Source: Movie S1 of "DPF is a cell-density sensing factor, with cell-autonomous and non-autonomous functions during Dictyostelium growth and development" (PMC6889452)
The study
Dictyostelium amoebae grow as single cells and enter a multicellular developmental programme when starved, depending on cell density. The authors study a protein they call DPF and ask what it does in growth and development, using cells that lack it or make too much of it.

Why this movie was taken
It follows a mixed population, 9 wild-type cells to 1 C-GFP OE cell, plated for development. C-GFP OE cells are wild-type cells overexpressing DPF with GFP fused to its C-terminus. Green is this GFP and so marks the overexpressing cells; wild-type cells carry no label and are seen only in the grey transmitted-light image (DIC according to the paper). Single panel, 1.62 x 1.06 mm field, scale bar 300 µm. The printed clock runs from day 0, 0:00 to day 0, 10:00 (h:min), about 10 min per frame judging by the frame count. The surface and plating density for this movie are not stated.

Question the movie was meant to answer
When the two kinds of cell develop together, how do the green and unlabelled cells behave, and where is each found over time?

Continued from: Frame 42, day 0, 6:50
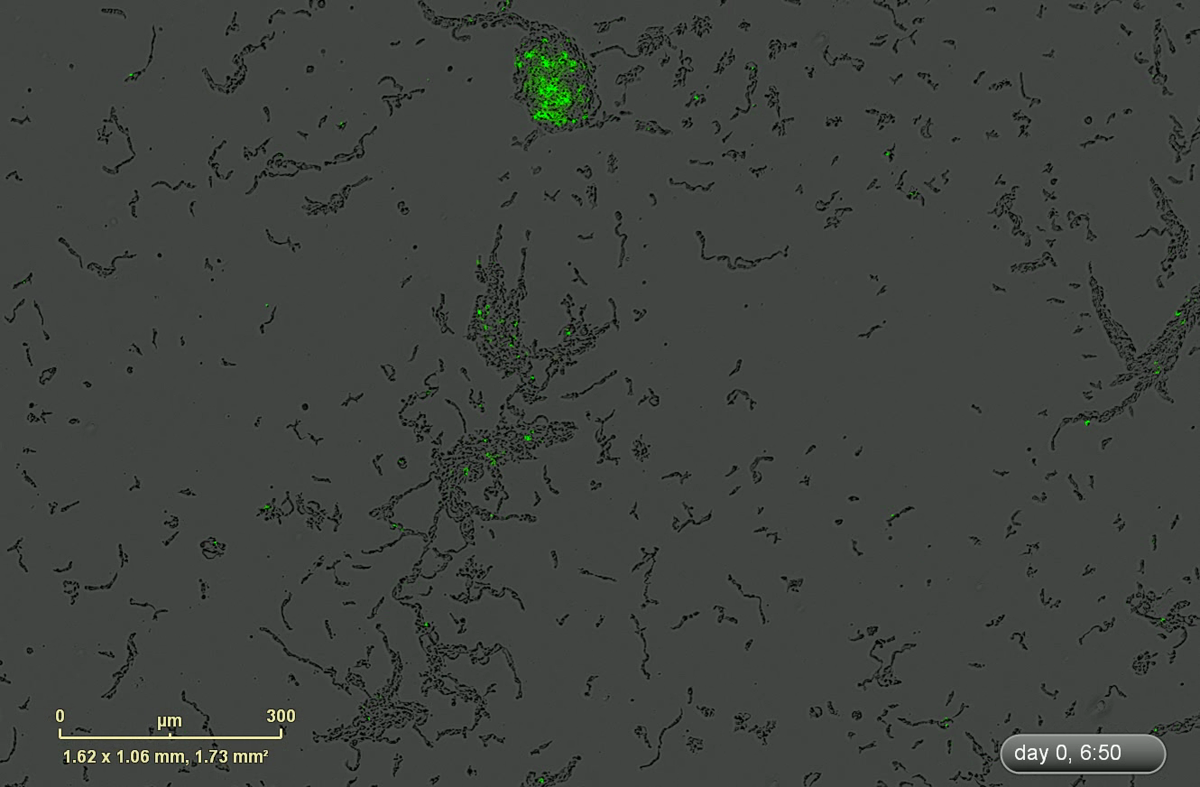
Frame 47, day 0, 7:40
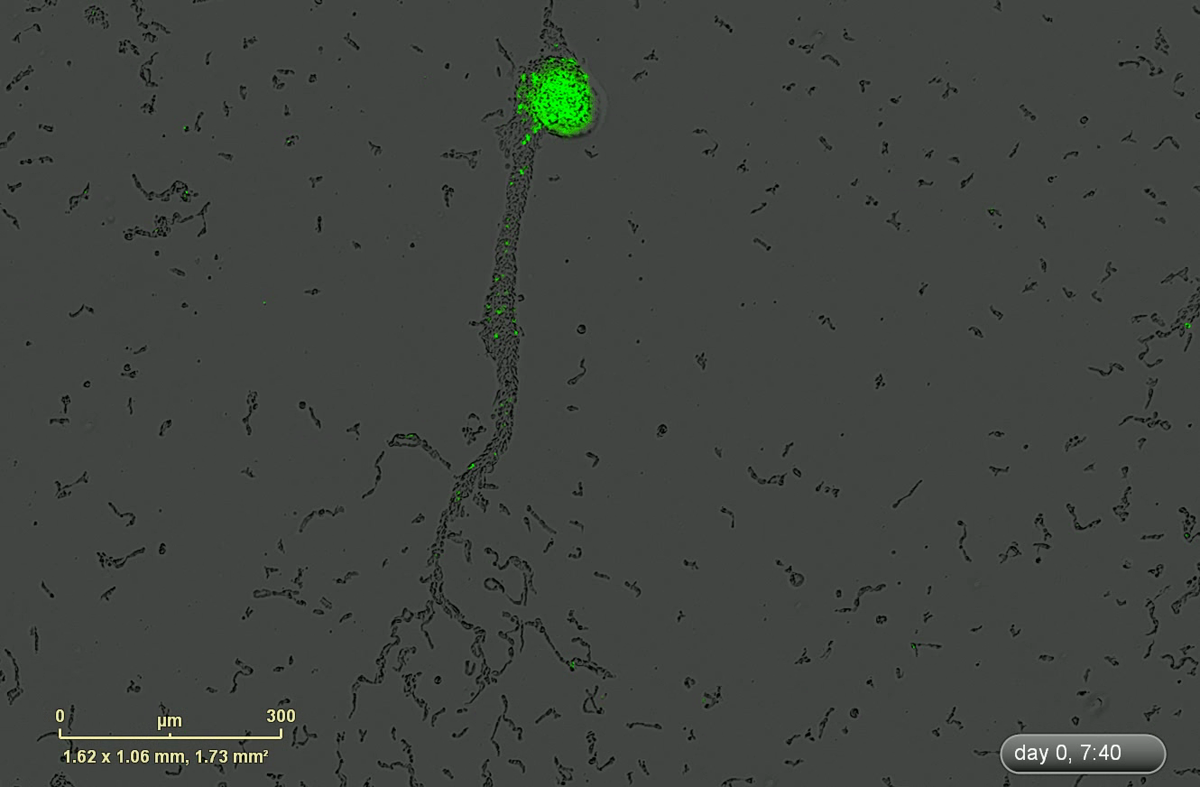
The mound near the top edge now dominates aggregation and captures its rival. The middle network's forked arms reach toward it by 7:00 and join by 7:10. The network's lower part briefly breaks off and rounds up, but is relinked by 7:20, and by 7:40 one stream of nearly 700 µm feeds the mound, with smaller files joining its far end. Probably the mound's stronger cAMP signal overrides the weaker centre, while adhesion bundles cells into a smooth stream.

The mound rounds up by 7:00 to about 100 µm and holds. GFP now covers nearly all of it, but this does not mean that DPF overexpressers fill it: its signal more than doubles from 6:50 to 7:40, while the visible GFP elsewhere falls by far less, and the stream entering it is mostly unlabelled. Overlapping light from a thick, rounded mound can hide the wild-type cells inside. What does hold is that little GFP remains elsewhere. Overexpressers make up only about 0.5% of the cell area outside mound and stream, against several per cent when plated, so they have joined more completely than wild type, either because they respond or adhere more strongly or because they are shed less. Fading GFP exaggerates the difference.

Many wild-type cells remain outside. Single cells reach their highest number since early streaming at about 7:20, so many have probably come loose from broken networks.

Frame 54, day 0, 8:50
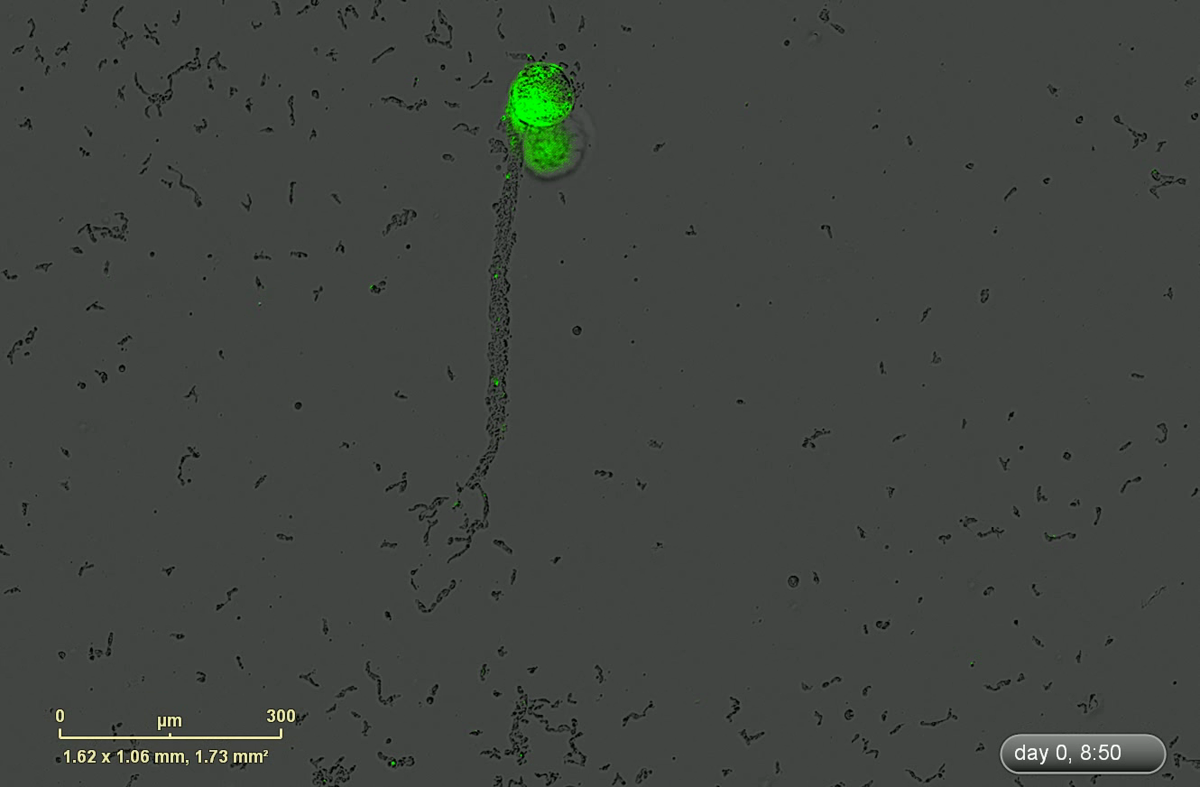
The mound is probably beginning to form a tip, while its remaining stream feeds cells into the base. It rises first without a fixed direction: a blurred, raised edge shows on the side away from the stream at 7:40 to 7:50, is gone at 8:00, and reappears at the lower side by 8:20. By 8:50 a second, rounded lobe about 75 µm across projects beside the stream. Because the lobe is blurred while the base stays sharp, it is probably above the surface; its dimmer GFP may reflect focus rather than less DPF. In other work, differentiating prestalk cells follow chemotactic signals to the top of the mound and make the tip, and cAMP waves persist at these stages (PMC6478855).

GFP covers much of the lobe and the base nearest the stream, and unlabelled cells can be made out mainly along the thinner opposite edge. Since overlapping light can hide unlabelled cells in the thick parts, this is not a map of where each kind lies. The stream thins and shortens to roughly 500 µm. Overexpressers stay a minority in it, about one part in twenty of its area until 8:20 and somewhat less after that, so most of the cells the mound takes in are probably wild type. Most cells still outside are unlabelled.

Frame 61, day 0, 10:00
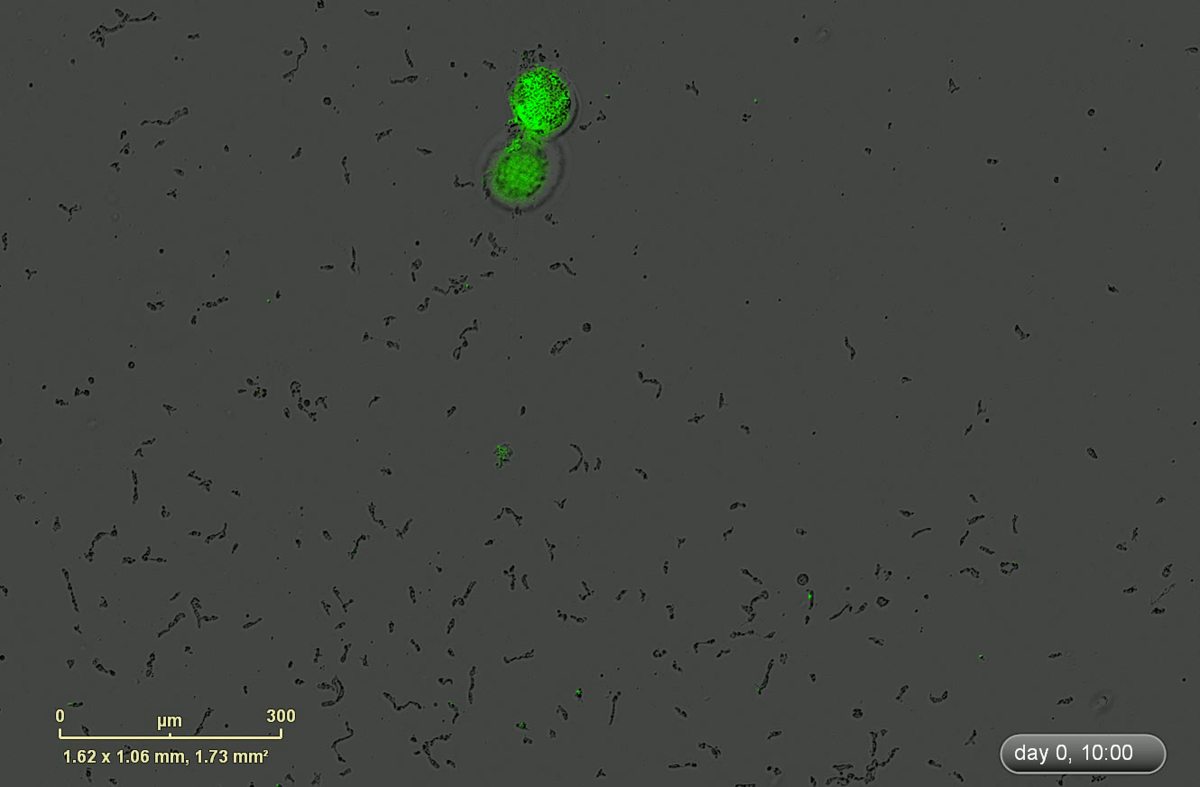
The mound takes in most of its remaining stream and becomes a two-lobed structure about 190 µm long. The stream's far end advances at roughly 10 µm per minute until 9:20, a speed typical of chemotaxing Dictyostelium cells, and the stream is gone by 9:40. Its loose tail end, including a few DPF overexpressers, breaks off and stays outside.

The raised lobe swings across to the stream side by 9:00, then moves farther from the base, leaving a narrower neck. This fits a tip or early finger leaning and extending, probably guided by cAMP, but the neck could also mean that the mound is splitting. Neither a slug nor a stalk is visible.

GFP covers both lobes, yet its total does not rise as the mostly unlabelled stream goes in. Many wild-type cells must therefore lie inside, hidden by overlapping light, so the share and position of each kind within the lobes cannot be read. A small dim overexpresser cluster lies well outside at 10:00, but most outsiders are wild type, still elongated and in short chains. In other work up to 15% of starving cells never aggregate, and which cells stay out depends on their nutritional state and genotype (PMC4184345). Excess DPF thus seems to favour entry into this mound without guaranteeing it; the mechanism remains open.

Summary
Starving Dictyostelium cells become multicellular, in other work, by relaying cAMP pulses, crawling toward the source and adhering in streams. Neither cAMP nor adhesion is reported here.

Until about 2:10, the two cell types lie intermixed and hardly travel; most overexpressers move only about 2 µm per 10 minutes. Both then become motile within half an hour, and short-lived groups form from 2:50. By 4:00, head-to-tail files lead into centres and the ground between them empties. Several early centres are rich in DPF overexpressers, with mostly wild-type tails.

Aggregation is not a one-way process. Compact, still flat groups seen around 4:50–5:20 loosen into rings and branching networks by 5:50, overexpressers disperse along them, and single cells, nearly all unlabelled, become about twice as numerous by 7:20. From 6:30 to 6:50 one aggregate near the top edge contracts into a mound and holds. By 7:10 it is linked to the middle network, which feeds it as a stream until about 9:40. At 10:00 it has two lobes joined by a neck, either an early tip or a dividing mound. Many cells, mostly wild type, remain outside as single cells or short chains.

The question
The movie answers partly. Both types become motile together, stream and enter aggregates together. Overexpressers join more completely: from 0:00 to 5:00 their share of the area of single cells falls from about 4% to 0.5%, while in dense aggregate cores it reaches nearly 30%. They are scattered among wild-type cells again at 5:50–6:30. From 7:00 GFP covers the mound and little remains elsewhere, but its brightness cannot show how many cells inside are wild type. Some overexpressers stay outside, and mostly wild-type groups form, so neither cell type's position is absolute.

The movie does not show why. DPF-GFP fades by about half per cell by 3:30, so dim overexpressers can pass for wild type, and only one mound lasts in this field.

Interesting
1. Compact groups reopen into rings and networks between 5:20 and 6:50. Cohesion may fall between signals, or sources may compete. The reopening is clear; its cause is not. A cAMP reporter, with wild-type-only and overexpresser-only fields as controls, would test this.

2. Overexpressers concentrate in the cores of flat aggregates by 4:50, where single cells can be told apart, and spread again when these open. This suggests signal-dependent differences in chemotaxis or adhesion rather than fixed stickiness. I am fairly sure of the enrichment, less of the explanation. The mound is different: its GFP rises about five-fold from 6:30 to 7:00 while the rest of the field loses little, so overlapping light from piled cells, not sorting, probably fills it with signal. Labelling wild-type cells with a second fluorophore, imaging in depth, and mixing in GFP-only cells as a control would settle both.

3. DPF-GFP fades in nearly every overexpresser that can be followed over the first two hours, by about a third. Lower synthesis, loss of the protein or bleaching could each do it. Blots of DPF-GFP over time, with GFP-only cells imaged alongside, would separate these.

4. Wild-type cells left outside at 10:00 are still elongated and in short chains, so they probably remain competent to aggregate. Many were probably shed when networks broke up; in other work up to 15% of cells never aggregate (PMC4184345). Exposing them to a cAMP-filled pipette, or replating them densely, would test competence.

